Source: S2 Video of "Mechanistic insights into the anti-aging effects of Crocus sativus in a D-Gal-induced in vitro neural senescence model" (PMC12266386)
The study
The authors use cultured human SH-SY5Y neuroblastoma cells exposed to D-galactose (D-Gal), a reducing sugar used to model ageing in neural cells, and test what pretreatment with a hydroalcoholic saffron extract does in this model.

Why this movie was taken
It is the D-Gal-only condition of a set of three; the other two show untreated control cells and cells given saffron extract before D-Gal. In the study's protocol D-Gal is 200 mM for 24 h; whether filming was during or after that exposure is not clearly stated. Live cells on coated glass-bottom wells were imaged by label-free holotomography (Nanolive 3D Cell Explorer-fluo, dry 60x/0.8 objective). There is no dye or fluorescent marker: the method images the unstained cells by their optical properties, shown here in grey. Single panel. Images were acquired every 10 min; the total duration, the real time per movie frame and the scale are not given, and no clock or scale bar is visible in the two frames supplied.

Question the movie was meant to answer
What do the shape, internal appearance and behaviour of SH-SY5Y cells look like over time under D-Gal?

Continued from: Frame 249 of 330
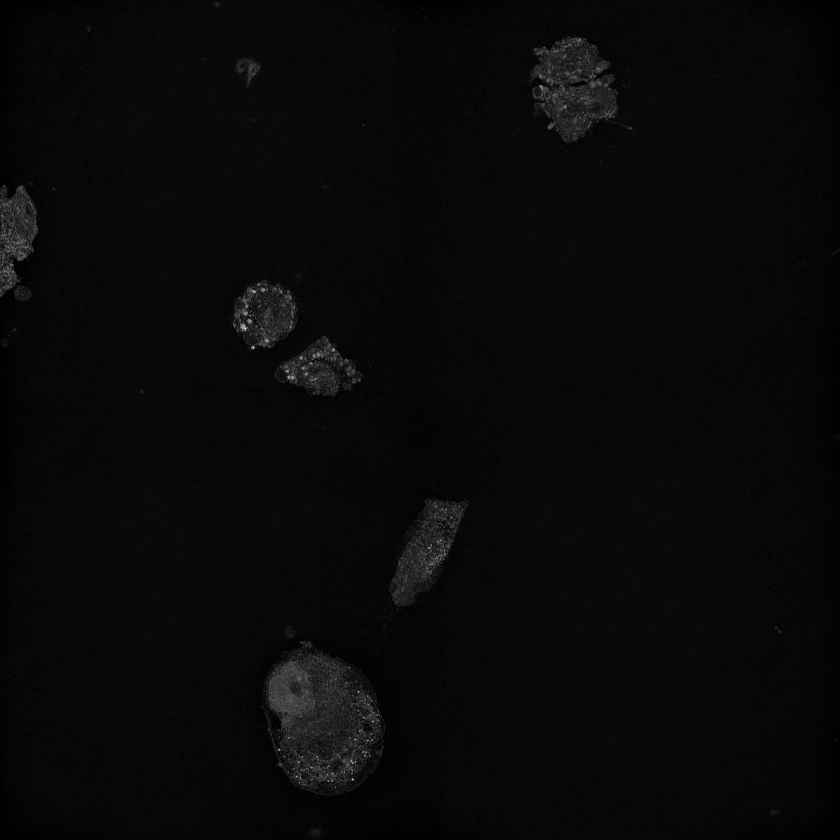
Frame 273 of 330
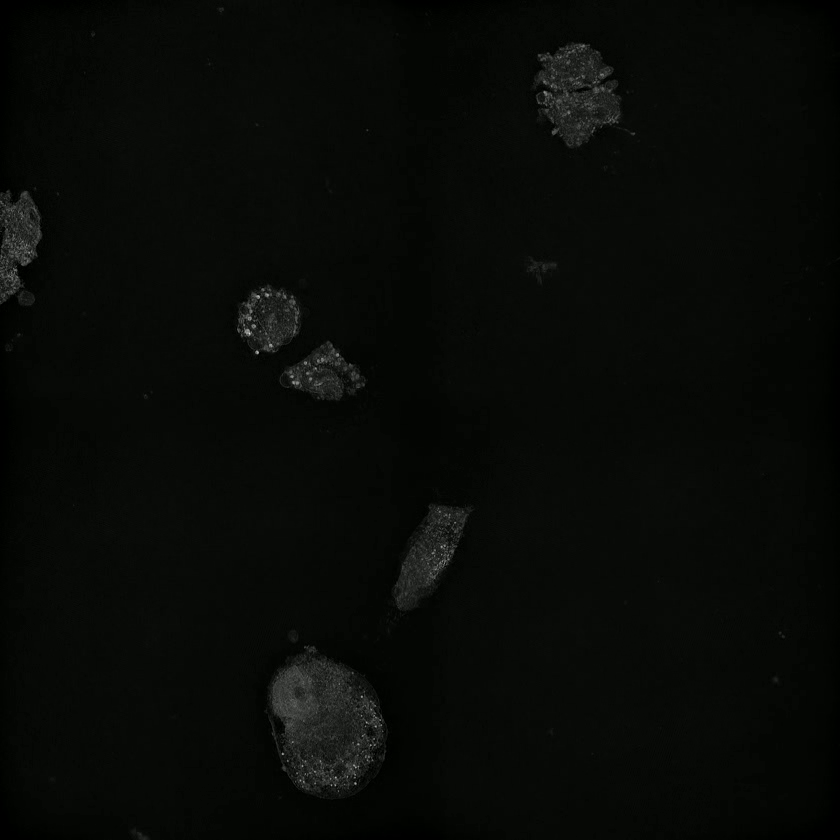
The cells stay in much the same inert state, and the largest cell's vacuoles have not resolved. Low-density spaces are still recognisable in its lower and outer cytoplasm, though a little softer again, as fine detail loses contrast in every cell. A shared optical drift therefore explains their softening better than recovery does. Its thin rim and length nearly hold, with only slight further contraction, so most of the water and solute it was going to lose has probably gone.

The elongated cell's granules remain concentrated along one flank and in the broader half, in the arrangement seen before, leaving the narrow end smoother. Their persistence argues against transport along microtubules or cytoplasmic flow.

The compact pair keeps its droplets and thin-rimmed compartment, with nuclei that no longer stand out, and the distant cluster keeps its cleft and blebs. Without crawling, division, neurite growth or organelle movement, no recovery of normal neuroblast behaviour is visible.

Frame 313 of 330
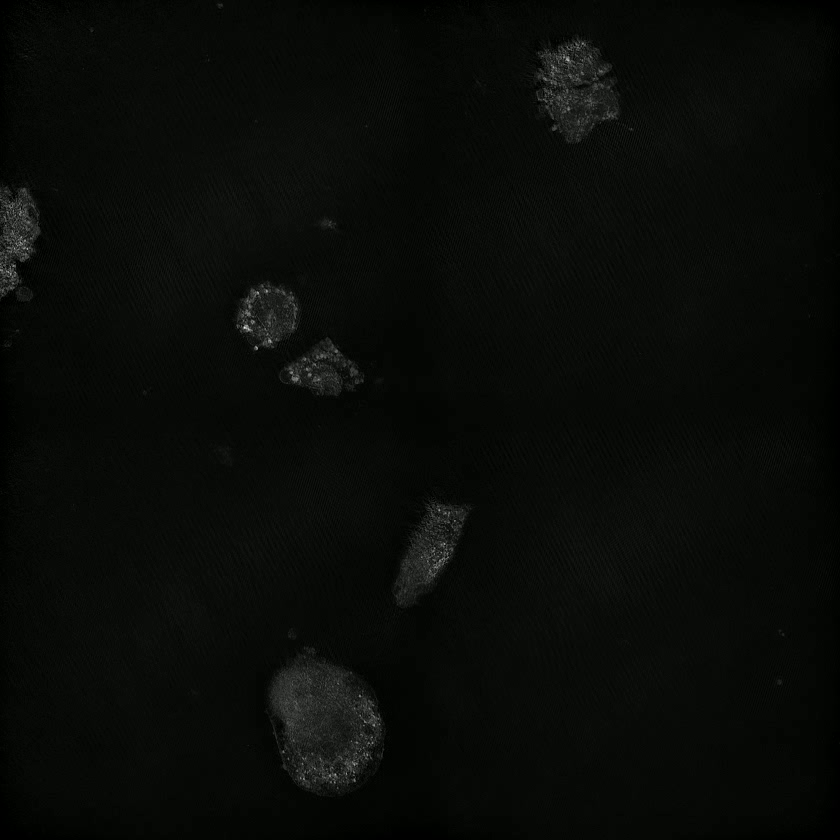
The cells remain in the same near-static state, with no new swelling, rupture, division, crawling or neurite growth. The largest cell contracts slightly more, the compact pair keeps its droplets and thin-rimmed compartment, and the distant cluster its cleft. The dense-ringed body has faded gradually until it is barely separable from the rest of the largest cell. Real loss of dense material could contribute, but fine detail softens in all cells over the same interval, so part of the fading is optical. At the end stripes cross the empty background and ripple through the cells; this is an imaging fault, not cytoplasmic breakdown.

About 21 hours have probably passed. Reported SH-SY5Y doubling times range from 27 to about 67 hours (PMC9326679), so having no division in this small sample says little about growth arrest. The prolonged stillness of edges, droplets and granules says more: most or all of the cells in view may already be dead but attached. Only a viability or membrane-integrity marker would decide.

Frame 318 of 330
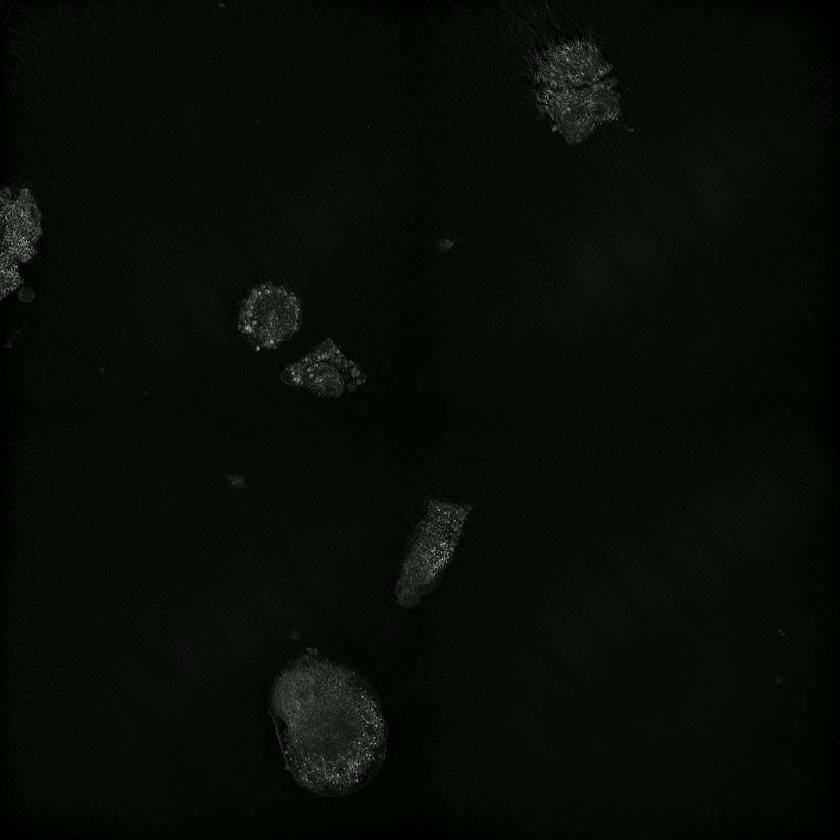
The cells stay in the same near-static state. The largest keeps its size, thin rim and peripheral granules, and the compact pair keeps its droplets and thin-rimmed compartment, so neither recovery nor further collapse is visible. Fine hair-like streaks now fringe the upper side of the distant cluster. They run on into the stripes crossing the empty background, so they are interference rather than newly grown filopodia, neurites or exposed retraction fibres. The single thin thread at the cluster's lower flank is different: it has been there since the start with the same shape and a dense tip, and is probably a retraction fibre or neurite remnant left on the substrate as the cells rounded up.

The cluster's body and cleft hold still. The coarser granule pattern in the elongated cell follows the same stripes, so it does not show renewed movement inside the cell.

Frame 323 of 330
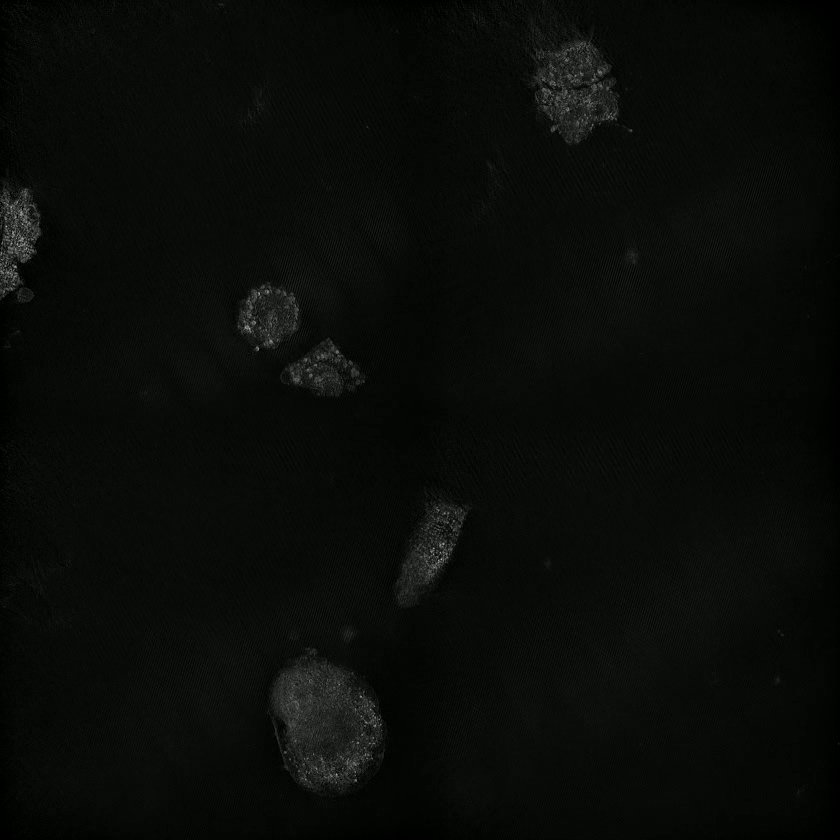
The cells stay in their inert, near-static state, with no swelling, rupture, crawling, division or neurite growth. The elongated cell's granular texture flickers between successive acquisitions while its outline holds, but the ripples match the stripes in the background, and the underlying granule groups at the broad end and along one flank stay where they were. This is therefore not evidence of transport. Faint streaks at its end facing the compact pair, and above the distant cluster, shift with the same interference pattern, so they are not protrusions. Fine texture softens in the pair and the largest cell at the same time, which fits failing image quality better than cytoplasmic breakdown. The pair's droplets and thin-rimmed compartment, the cluster's cleft and the largest cell's size all persist.

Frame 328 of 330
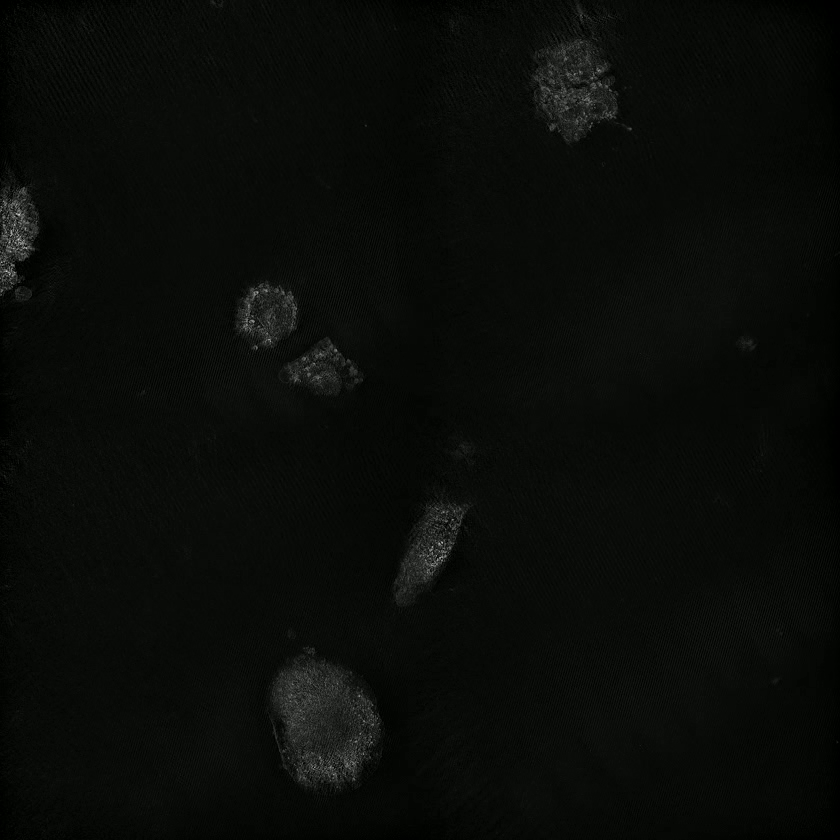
The cells end the movie much as they were in the last several notes: attached, compact and inert, neither recovering nor breaking down further. The largest cell keeps its size and rim. The fine granules at its periphery, the droplets in the compact pair and the cluster's cleft all soften together in the last acquisition, which fits a shared loss of image quality better than a simultaneous change in cytoplasm.

The elongated cell's texture ripples with the background stripes inside a fixed outline, so it gives no evidence of granule movement. A loose body near the largest cell moves away between acquisitions while the cells stay put, as drifting debris would.

Overall, one cell vacuolated, rounded up and then shrank, the others slowly contracted while their nuclei lost contrast, and none in view visibly crawled, divided or grew a neurite. Untreated cells filmed in the same study crawl and extend neurites over a similar time, so the inertia is specific to this field rather than to the imaging. Attributing it to D-galactose still needs more fields, and calling the cells dead or alive needs a viability marker.

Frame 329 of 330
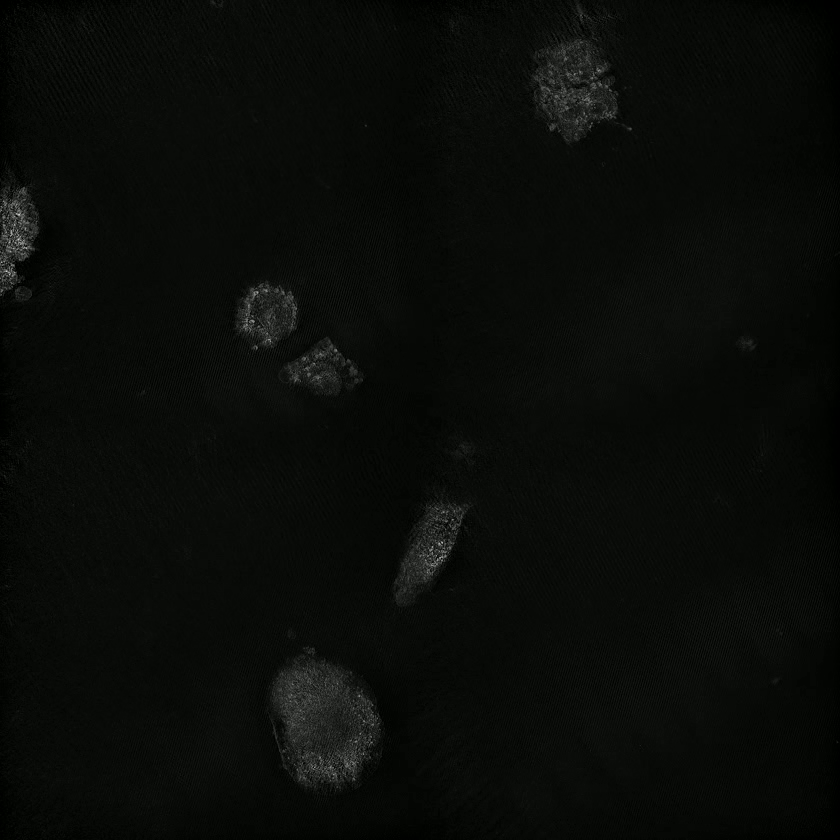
The cells do not visibly change over this single-frame step. The compact pair keeps every droplet and the thin-rimmed compartment in place, the elongated cell's granules hold the same pattern, and the largest cell and the distant cluster keep their outlines. Even the loose bodies in the medium stay where they were. This is probably the same acquisition shown again, as the earlier two- or three-frame repeats suggested, so the stillness is no further evidence that organelle movement has stopped or that the cells are stable.

The biological reading therefore stands: the cells remain attached but show no crawling, division or neurite growth, and whether they are alive or what part D-galactose plays cannot be settled from this movie alone.

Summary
SH-SY5Y cells keep their volume by balancing ion pumping, water flow and cortical tension, move by protruding and pulling on adhesions, and stir their organelles with ATP-driven forces. D-galactose could disturb all of these through oxidative, glycation and osmotic stress. Each acquisition fills two or three frames, so the movie covers about 22 h. The cells in view are almost inert throughout. Granules in the elongated cell and droplets in the compact pair keep their relative places from the first hours to the end, so no organelle transport is visible. The pair, the elongated cell and the cluster contract to about three quarters of their early footprint while the distances between them hold. The pair's nuclei lose density until they no longer stand out (frames 6 to 167). The largest cell is the exception: it becomes foamy with low-density vacuoles (frames 18 to 85), rounds up inside a fading envelope by frame 85 (about 6 h), then the envelope empties to a sharp rim near frame 105 (about 7 h) and collapses around contents that now hold still, shrinking ever more slowly. No cell migrates, divides or grows a neurite. Fine detail softens from about frame 240, and interference stripes mark the last 20 frames or so.

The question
Under D-Gal, the cells are sparse, compact or rounded, and lack long neurites. They contain dense droplets, granules and vacuoles, and some bear persistent blebs (frames 1 and 31). They stay in place while slowly contracting, and one cell vacuolates, rounds up and collapses (frames 31, 85, 126 and 167). In the untreated and saffron-pretreated movies of the same study, cells crawl, extend neurites and change their internal texture within 20 minutes, so the D-Gal field differs sharply in behaviour. The movie answers the descriptive question well for shape and motility. It cannot show that D-Gal caused the state, because most cells are already damaged at the start and only one small field is shown per condition. It also cannot settle viability or division rate, and late internal detail is degraded (frames 313 and 329).

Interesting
1. The cell interiors are nearly frozen. Over 20 minutes the fine internal pattern matches itself almost perfectly (correlation about 0.97, against about 0.4 in control cells), and still matches at about 0.93 after 4 h. Dead, ATP-depleted or gelled cytoplasm would explain this; in T cells, ATP depletion slows intracellular diffusion (PMC7514293). Confidence in the stillness is high, in its cause moderate. Add propidium iodide, an ATP sensor and tracked lysosomes, from before D-Gal is added.

2. The largest cell's envelope empties as it shrinks. Leakage through a permeable membrane fits better than regulatory volume decrease, which should concentrate the cytoplasm. The shape change is certain; the emptying is less so, because this cell's focus shifts near frame 101. Add a membrane-integrity dye and a cytosolic protein marker, use full refractive-index stacks for dry mass, and label lysosomes and ER to identify the vacuoles.

3. Cells contract together and their nuclei fade. Internal landmarks draw in with the outlines and neighbouring droplets stay sharp until after frame 167, so neither is simply focus. Water loss, protein leakage or chromatin breakdown could contribute. Confidence is moderate. Follow a live DNA dye and caspase reporter alongside three-dimensional volume, with equal-osmolarity mannitol as control.

